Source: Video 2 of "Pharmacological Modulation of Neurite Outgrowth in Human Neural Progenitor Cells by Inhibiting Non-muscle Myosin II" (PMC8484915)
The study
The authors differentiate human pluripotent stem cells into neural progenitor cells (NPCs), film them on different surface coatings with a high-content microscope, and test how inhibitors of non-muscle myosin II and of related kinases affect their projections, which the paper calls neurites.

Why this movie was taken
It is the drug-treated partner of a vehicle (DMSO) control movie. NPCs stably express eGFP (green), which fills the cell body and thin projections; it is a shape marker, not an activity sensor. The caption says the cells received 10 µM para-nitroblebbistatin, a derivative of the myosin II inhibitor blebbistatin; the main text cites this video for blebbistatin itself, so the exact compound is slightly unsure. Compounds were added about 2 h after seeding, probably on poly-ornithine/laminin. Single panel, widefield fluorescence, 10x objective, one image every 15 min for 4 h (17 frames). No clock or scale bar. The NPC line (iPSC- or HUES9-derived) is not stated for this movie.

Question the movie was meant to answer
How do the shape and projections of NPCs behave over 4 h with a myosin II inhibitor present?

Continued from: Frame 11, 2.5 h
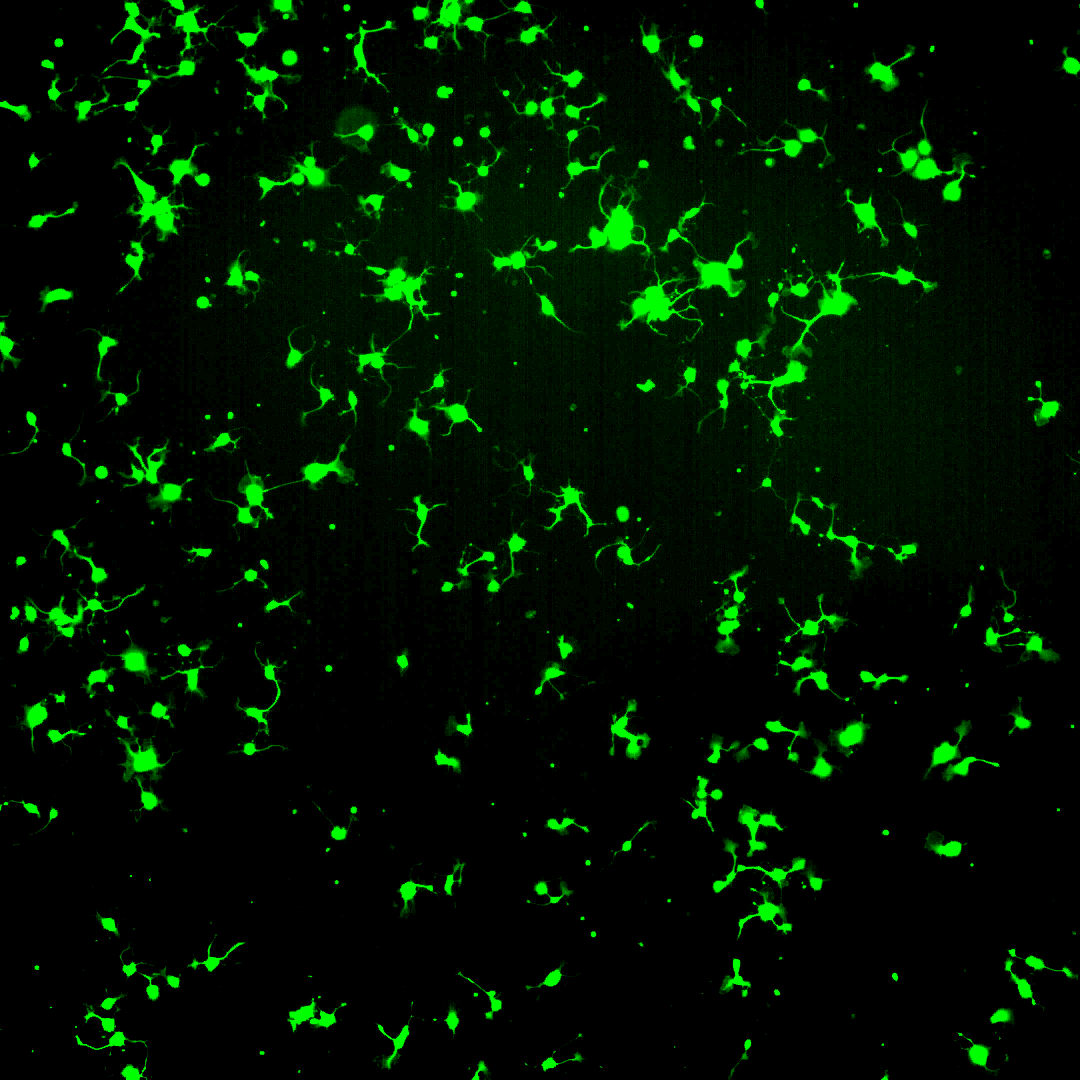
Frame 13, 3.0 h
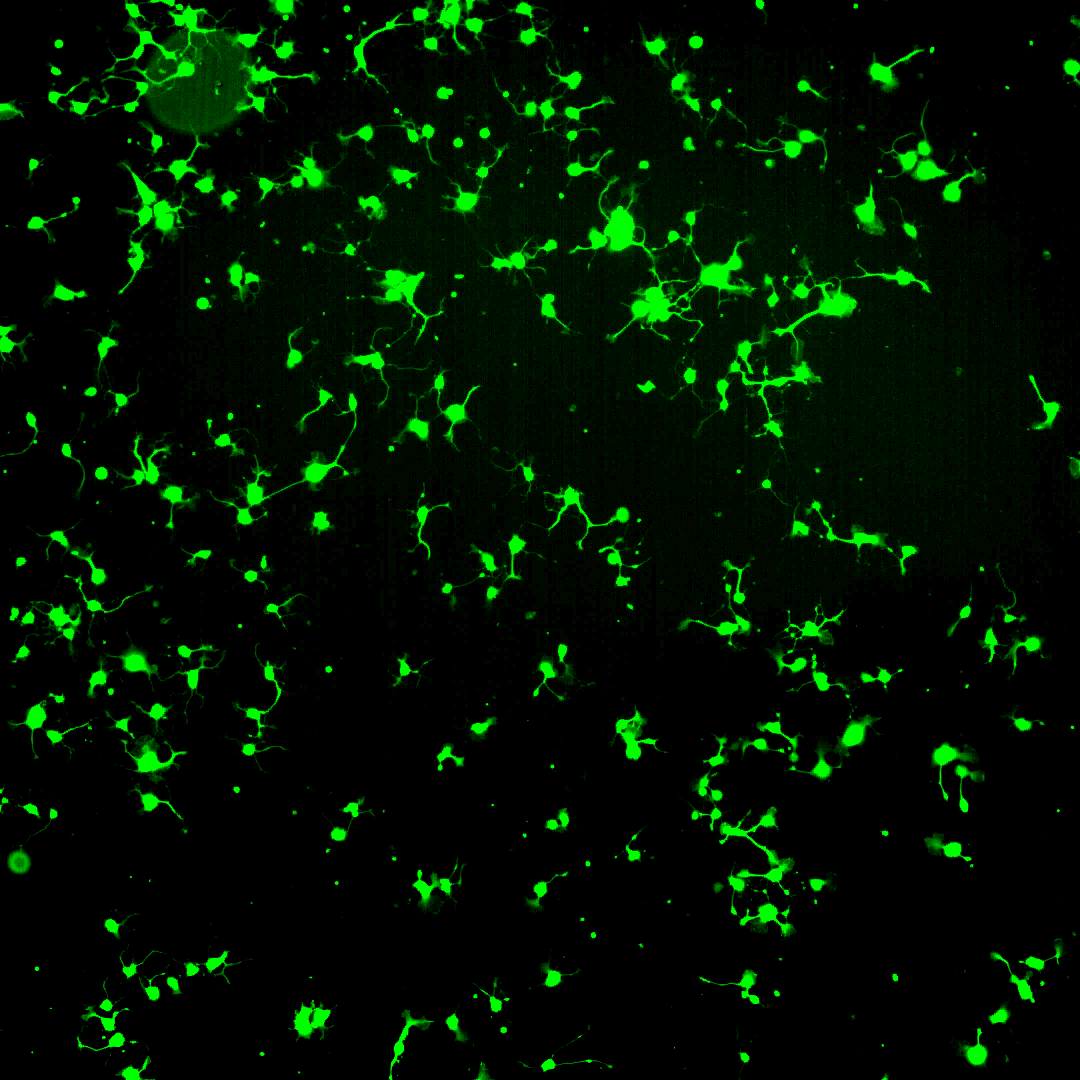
The progenitors keep turning broad edges into long, shaped arms and using them to reach one another. In the lower right half, the cell or tight group that splayed earlier now has a long, thick arm running down to the cluster below. In the left-centre, one large cell keeps a fan for 15 min while the cell above extends a thin tail down to it; by 3.0 h that fan has gone and a thicker curved process joins the two. The upper cell thus supplied at least part of this link. A stacked group further right separates, its lower body sending out a long sideways arm tipped by a fan, while a thin strand still joins it to the upper body. Such fans probably mark sites of actin assembly, with the shaft narrowing behind them.

A newly settled cell near that left-centre link goes from round to short-pointed in 15 min, so spreading remains quick late in treatment.

Loss is equally brisk: a two-ended spindle cell in the sparse lower middle pulls in to a compact body with one short process, and a neighbour's elongated form collapses. Low tension therefore does not lock extended shapes in place.

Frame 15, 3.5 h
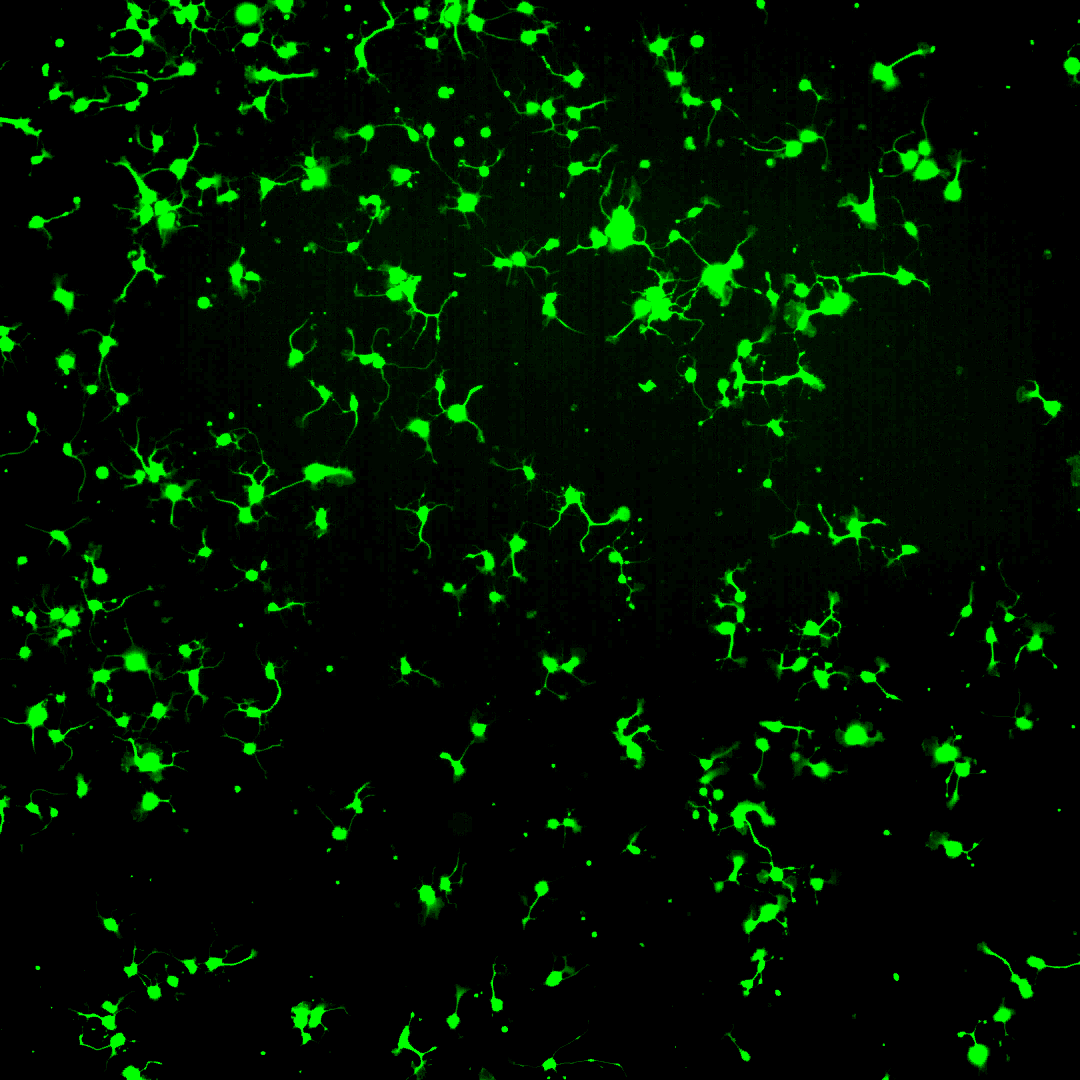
The progenitors are now rebuilding arms into broad lamellae and lamellae back into arms within 15 min steps, so this exchange has not settled late in treatment. In the stacked group right of centre, the lower body loses its sideways arm as a fan opens beneath it, and that fan then becomes a straight downward shaft. The opposite happens in the splayed cell or tight group: a lamella appears between its arms, the body becomes a thick arch, and its heavy arm to the cluster below is reduced to a slender strand. Actin assembly probably switches direction faster than microtubules can stabilise a shaft.

Links turn over too. The left-centre cell's curved connection to the cell above thins to a barely visible thread while that cell puts out a broad extension sideways, yet its older straight link stays. Thinning of this kind can leave a membrane tether too fine to follow at this resolution, so a faded link is not always a broken one. The large right-hand cluster loses its thick arm, leaving fans. Two cells in the sparse lower middle gain a joining process that persists. A few isolated cells remain round, so weakened myosin II does not make every cell spread.

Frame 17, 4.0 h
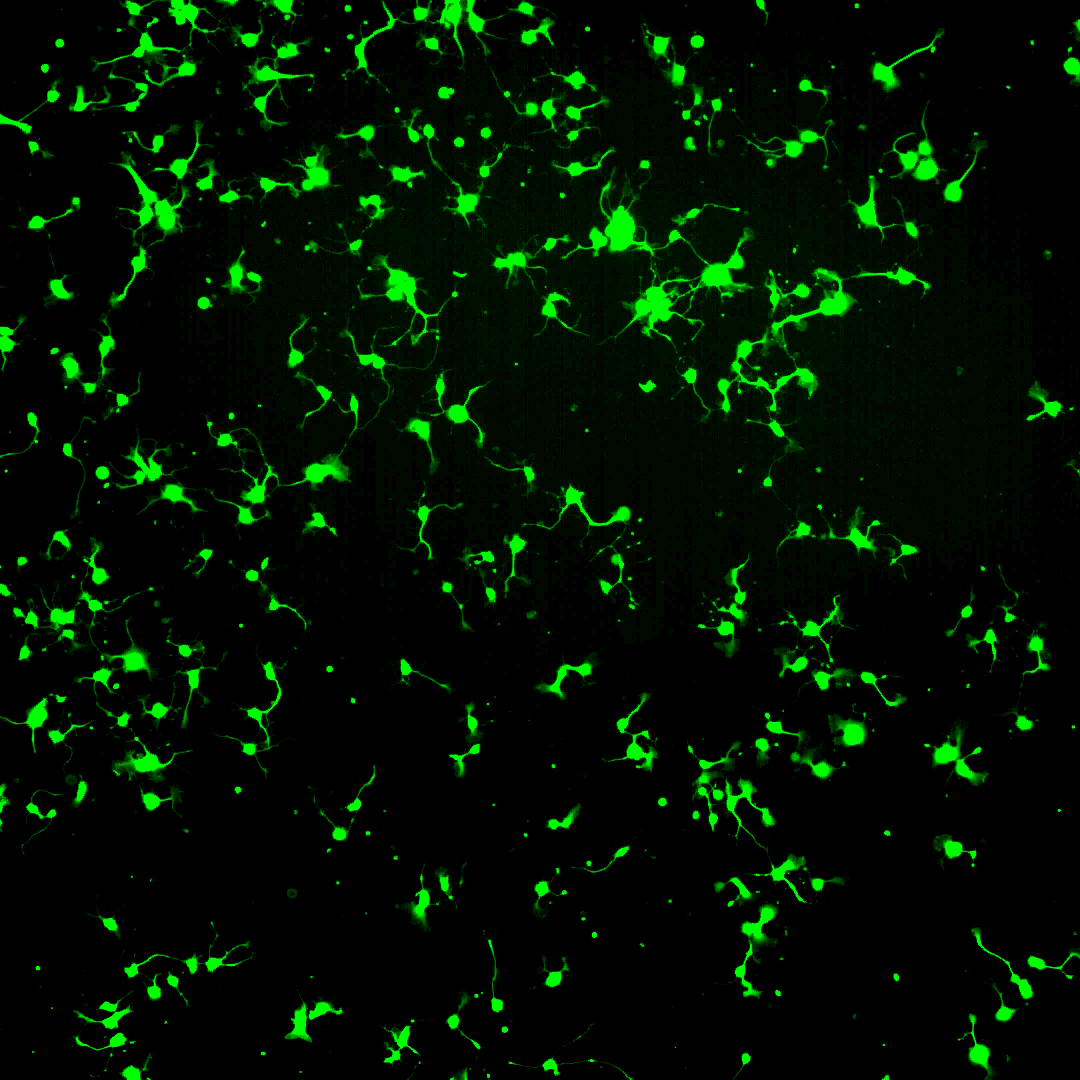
After 4 h with the inhibitor, the progenitors still build processes quickly and have not settled into one shape. The large right-hand cluster, which had lost its thick arm, puts out a new one ending in a fan within 15 min. By 4.0 h that arm has narrowed and reached the group below, probably as actin assembly carries the tip forward. An isolated cell in the sparse lower middle draws out a long curved process in the last 15 min; its body moves little, which favours tip extension over a towed tail.

Withdrawal continues alongside. A nearby cell loses its single process and becomes compact, and a pair joined at 3.5 h separates, so that link was short-lived. The splayed group's strand to the cluster below becomes thinner but still spans the gap.

Weakened myosin II therefore permits both extension and retraction throughout, but most bodies barely travel: cells with arms shift by a median of about 7% of a round cell's width per 15 min here, against more than 40% in the vehicle movie. Projections also multiply in that movie, so their gain alone is not a drug effect; the stationary bodies are the clearer difference.

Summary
Neural progenitors shape themselves by balancing actin-driven protrusion and adhesion against myosin II tension and retraction; microtubules probably support the longer shafts. With the inhibitor present, they kept protruding and reshaping throughout while most bodies stayed in place. At 0.0 h the population mixed round cells, clusters, skirted cells and a few already branched ones. By 0.5 h many broad edges had become discrete processes, some spanning gaps between cells. From 1.0 to 2.0 h newly settled cells spread, some growing points or arms within 15 min, while arms and lamellae converted into one another. From 2.5 to 3.5 h broad groups splayed into thick or fan-tipped arms, many soon withdrawn or rebuilt as lamellae. By 4.0 h thin process length per cell body was about twice that at 0.2 h, yet growth and loss continued and some cells stayed round. Low tension probably favours outgrowth wherever adhesion allows, while residual motor activity, detachment or cytoskeletal disassembly could explain withdrawal.

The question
With the inhibitor present, NPCs move from mostly compact or broadly spread shapes toward long, often branched projections, which remain dynamic. The 0.0, 0.5, 2.0 and 4.0 h frames show the shift; the 15 min steps around 1.0–1.5 h and 3.0–4.0 h show extension, withdrawal and switching between arms and lamellae. The companion vehicle movie shows which part may be the drug. Projections multiply there too and reach a similar length per body by 4.0 h, although treated cells carry more in the frames between. Body movement differs far more: cells with arms shift by a median of about 9% of a round cell's width per 15 min with the inhibitor, against about 40% in vehicle. The likely drug effect is therefore loss of cell-body travel with protrusion spared, not outgrowth as such. This is one field per condition, with unequal density and starting shape, late-settling cells and 15 min sampling, so replicates are needed.

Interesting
Bodies stay still while their arms turn over, so protrusion and body movement appear uncoupled. In migrating olfactory interneurons, myosin II at the cell rear drives the soma forward and blebbistatin slows it (PMC11790904); the same failure may hold these NPCs in place. Confidence is moderate to high for the pattern, low to moderate for the cause. Track nuclei in control, treated and washout cells at matched density.

Broad fans keep forming despite the inhibitor. In hippocampal neurons, 20 µM blebbistatin removed growth-cone lamellipodia and shrank growth cones by more than 60% (PMC5741660). NPC lamellae may depend less on myosin II, or 10 µM may leave some activity. Confidence in either is low. Test a dose series with actin and phospho-myosin light chain imaging.

Some links outlast free processes. The left-centre pair's straight link lasts from 0.5 to 4.0 h. The large right-hand cluster's link to its neighbour fades to background at 2.8 h and then returns, so it is renewed or too thin to follow, not simply stable. Contact may stabilise processes, but other links broke; confidence is low. Compare lifetimes of tracked free and touching processes, with and without N-cadherin blockade.

